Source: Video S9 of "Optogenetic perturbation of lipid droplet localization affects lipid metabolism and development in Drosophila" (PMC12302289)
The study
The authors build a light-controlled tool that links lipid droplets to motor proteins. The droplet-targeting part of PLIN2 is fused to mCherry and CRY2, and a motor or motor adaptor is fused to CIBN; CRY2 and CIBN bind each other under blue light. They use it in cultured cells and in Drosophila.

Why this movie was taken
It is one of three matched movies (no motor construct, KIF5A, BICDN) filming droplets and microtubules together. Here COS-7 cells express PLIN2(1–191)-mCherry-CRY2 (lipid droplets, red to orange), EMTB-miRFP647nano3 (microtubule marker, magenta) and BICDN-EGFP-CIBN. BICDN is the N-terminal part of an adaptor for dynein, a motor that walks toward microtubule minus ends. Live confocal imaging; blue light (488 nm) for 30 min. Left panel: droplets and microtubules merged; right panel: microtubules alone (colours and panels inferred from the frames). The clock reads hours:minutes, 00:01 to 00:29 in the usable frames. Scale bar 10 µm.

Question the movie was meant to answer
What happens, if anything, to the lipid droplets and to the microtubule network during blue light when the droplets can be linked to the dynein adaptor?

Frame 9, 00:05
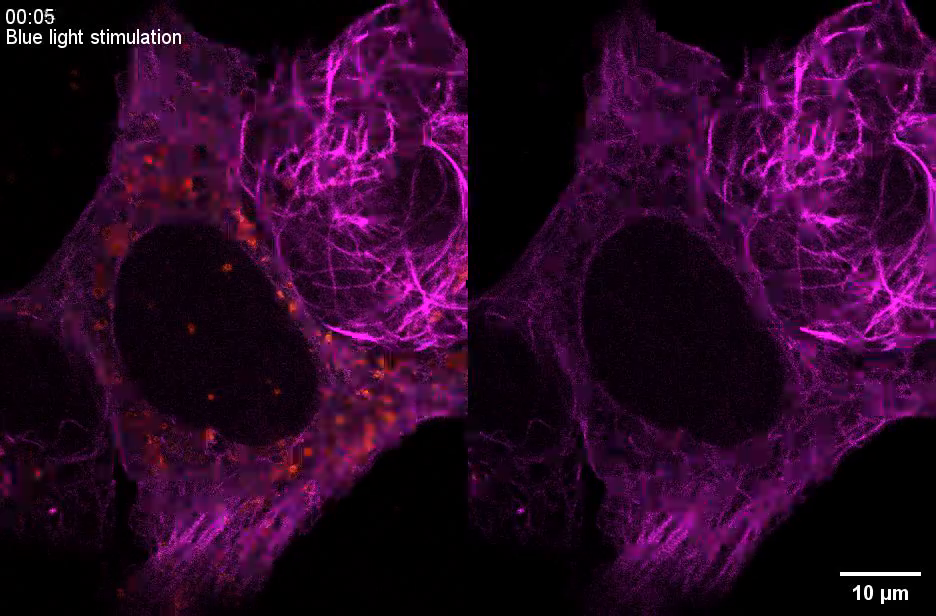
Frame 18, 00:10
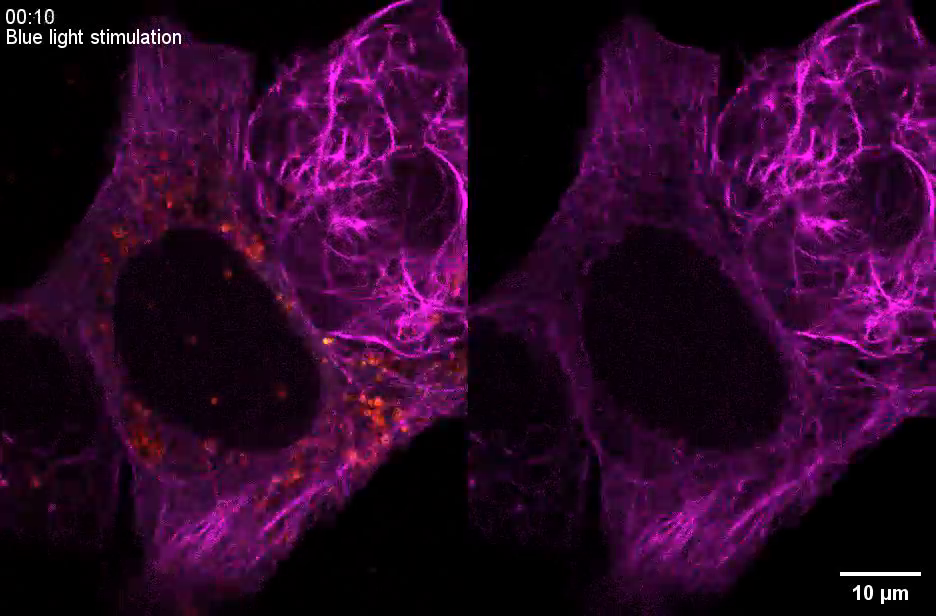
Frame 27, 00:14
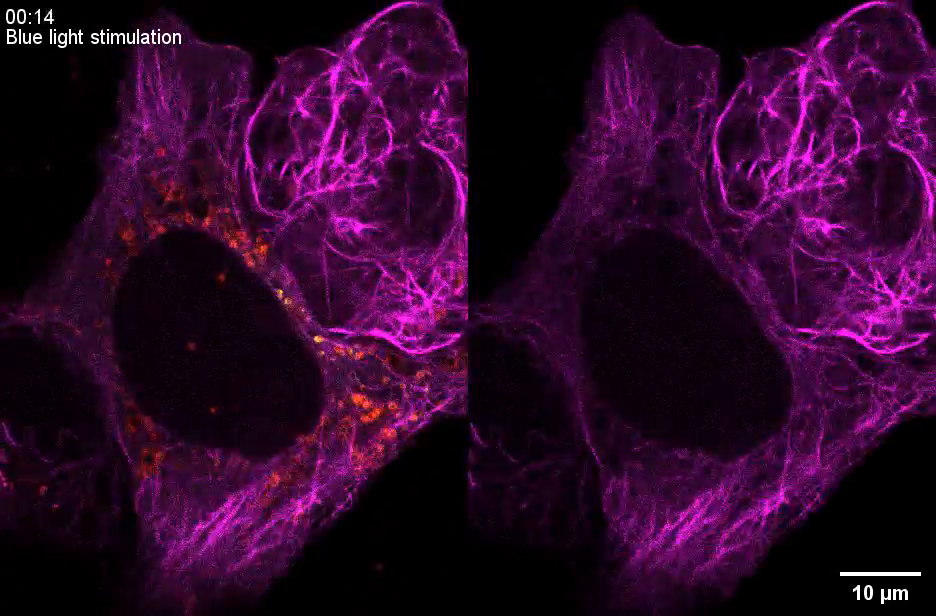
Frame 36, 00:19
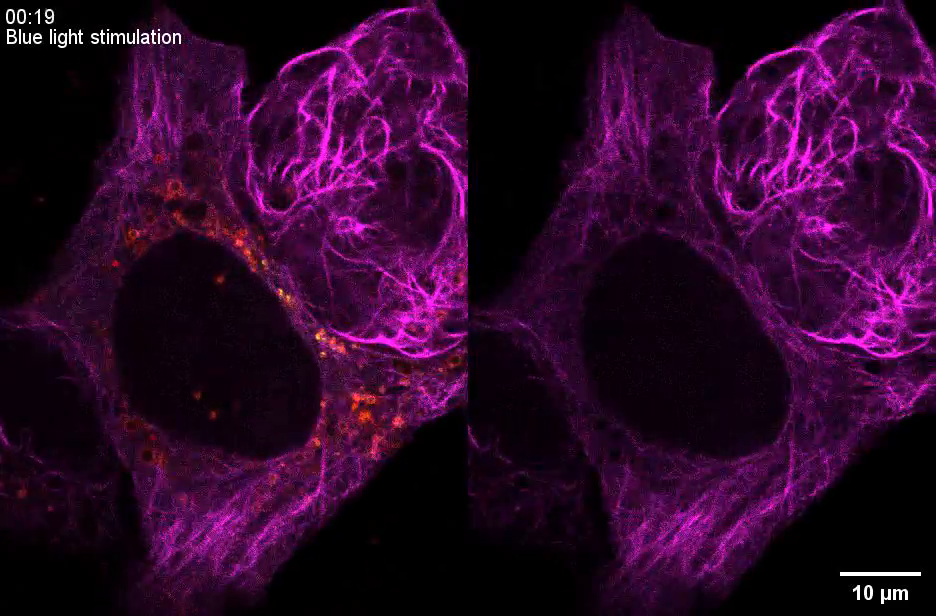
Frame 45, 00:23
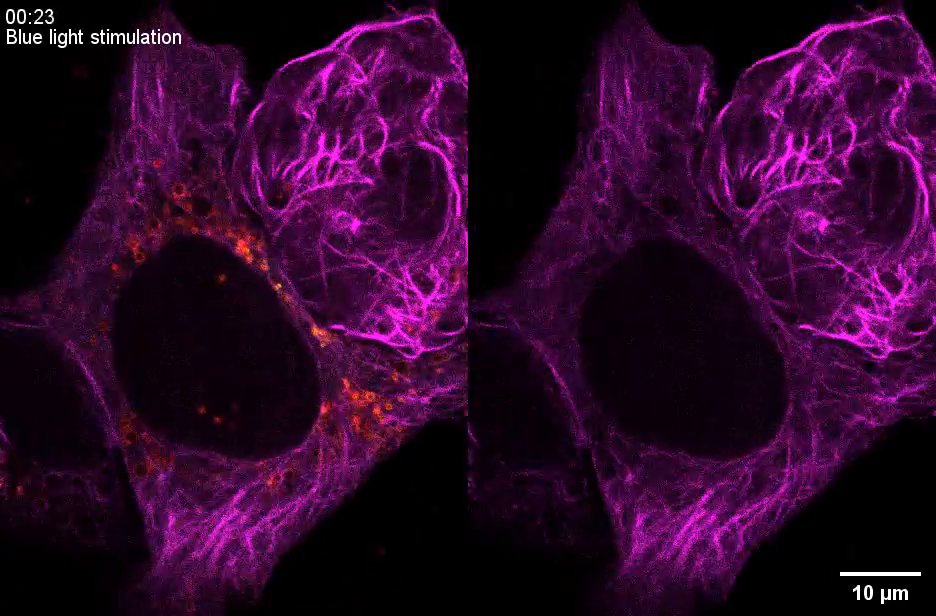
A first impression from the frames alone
Round dark voids without a PLIN2 ring remain where droplets were: some droplets may lose their coat signal instead of leaving. Seen: from about 00:07, and clearly from 00:14 to 00:29, round holes about the size of large droplets or bigger interrupt the EMTB and diffuse signal above the nucleus. Many have no droplet ring or only a faint one, in a region full of bright rings at 00:01. Known: a lipid core excludes cytoplasmic markers, and total in-plane droplet signal falls by about half. Inference: some apparent clearing could be droplets that stay but lose PLIN2(1-191)-mCherry-CRY2, by bleaching, by coat displacement, or by small droplets being pulled off while large ones stay. Swollen endosomes or macropinosomes are the alternative. This changes how the inward redistribution is read, because ring loss and transport would look alike.

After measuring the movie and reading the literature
Dark holes exist, but no coat loss shown
Dark round holes without a droplet coat are real in this cell, but at least one of the clearest is already there in the first frame and old droplet positions do not stay dark, so the movie gives no good evidence that droplets stay behind and lose their label, although where most of the late holes come from could not be determined.

When droplets are tied to the dynein adaptor in this one cell, red rings clear from the upper lobe and gather beside the nucleus. The first reader saw dark round holes in the cleared zone and asked whether some were droplets that stayed and lost their label.

First the limits. Nothing here marks neutral lipid or fluid-filled compartments, so what the holes are cannot be tested. Tracing late holes back also failed: 5 of 19 reach frame 1 unbroken, no better than random starting points (24% and 19%). The origin of most late holes is therefore unknown.

What is seen is narrower. The panels register exactly, so the droplet channel can be isolated. A hole just above the nucleus, about 2 µm wide, is already dark at frame 1 with no ring of its own, and its forward path and its backward path from frame 39 agree. Separate droplets touch part of its surroundings. Two further frame-1 holes look alike, but one is lost later and the other is linked uncertainly. So some holes predate droplet clearing in this recording, which itself begins one minute into light.

A second test asks whether vacated sites stay dark. As a set, the 15 brightest upper-lobe droplet sites show the expected dip at frame 1 (0.86 against 0.98), a weak one at frame 6 (z -1.7), and none from frame 15 onward. Stationary stripped droplets should have left a lasting dip. Drifting or rare ones would be missed.

Large ringless holes are more numerous late, up to 10 against 2-4, but a brightness-inverted control gives equal counts and a similar trend. Compression blurs frames 9-26.

The other movies help only partly. In the KIF5A cell, 1 of 2 holes is clear of droplet signal from first to last frame; the second has droplets against it at first, and that signal falls, which departure or coat loss would both produce. The no-motor cell ends with its starting droplet signal. In the main cell in-plane signal halves while the right juxtanuclear zone about doubles; I could not tell whether the rest moved out of plane.

The paper reports redistribution and an unaltered microtubule network, not holes or coat loss. Plin2 helices exchange within seconds in yeast, which makes lasting loss on single droplets less likely, though CRY2 clustering could change this.

The best reading is ordinary: marker-excluding compartments, some present from the start, uncovered as droplets leave. Coat loss is unsupported, not excluded. A far-red lipid dye with dextran would decide.

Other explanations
1. Large droplets stay and lose their PLIN2 coat, about 0.08. For: lipid cores would be dark; weak dark excess at old sites at frame 6 (z -1.7); second S8 void loses adjacent signal; in-plane droplet signal falls by half (1.32 to 0.64 million). Against: no lasting dip at 15 old sites from frame 15; V1 has no own ring at frame 1; no single ring was seen fading in place; Plin2 helix exchange takes seconds in yeast. The site test would miss droplets that drifted, and rare events.
2. Bleaching, about 0.03 as cause of voids. Against: no-motor cell keeps its signal under light (2.84 to 2.92 million, dipping to 2.26 in between); upper lobe falls from 136 to 9-15 thousand while right juxtanuclear rises from 45 to 82-93 thousand. For: spots over the nucleus drop between frames 1 and 3 before holding; neighbour-cell brightest spot falls 106 to 74, so some bleaching is possible.
3. Vacuoles or macropinosomes new during light, about 0.2 for the late holes. Cannot be separated from the best reading without markers.
4. Texture or compression, about 0.5 for small or faint holes; low for V1 (inverted control).
5. Droplets never labelled by PLIN2(1-191), about 0.1 for single voids; not excluded. (Rivals 3-5 concern subsets, so figures do not sum to 1.)

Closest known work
Nearest opened: PMC12302289 (source): same tool and cells; reports droplet redistribution, not voids. PMC8064757 (opened): Plin2 and Plin3 helices exchange between droplet and cytosol with half-lives of a few seconds in yeast; no motors, CRY2 or voids. PMC4976208 (opened): dynein-driven droplets in COS1 cells; no coat loss. Openings only, not opened: PMC2582182 (BicaudalD and droplets), PMC4973667 and PMC3146493 (macropinocytic and endocytic vacuoles). Searches found no perilipin stripping by recruited motors. What is left as new: nothing demonstrated; only the untested question.

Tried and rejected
Back-tracing of 19 late voids: at chance, so not used as support; the forward traces share this weakness. Void counts: late rise not separable from the inverted control. Frames 9-26 not used for shape. A check returned nothing and was rerun as a check. A ringed-droplet control at frames 33-54 was badly centred (core ratio 0.66-1.27) and dropped. My earlier statements that three voids persist, and that both S8 voids are ringless, were too wide and are withdrawn.

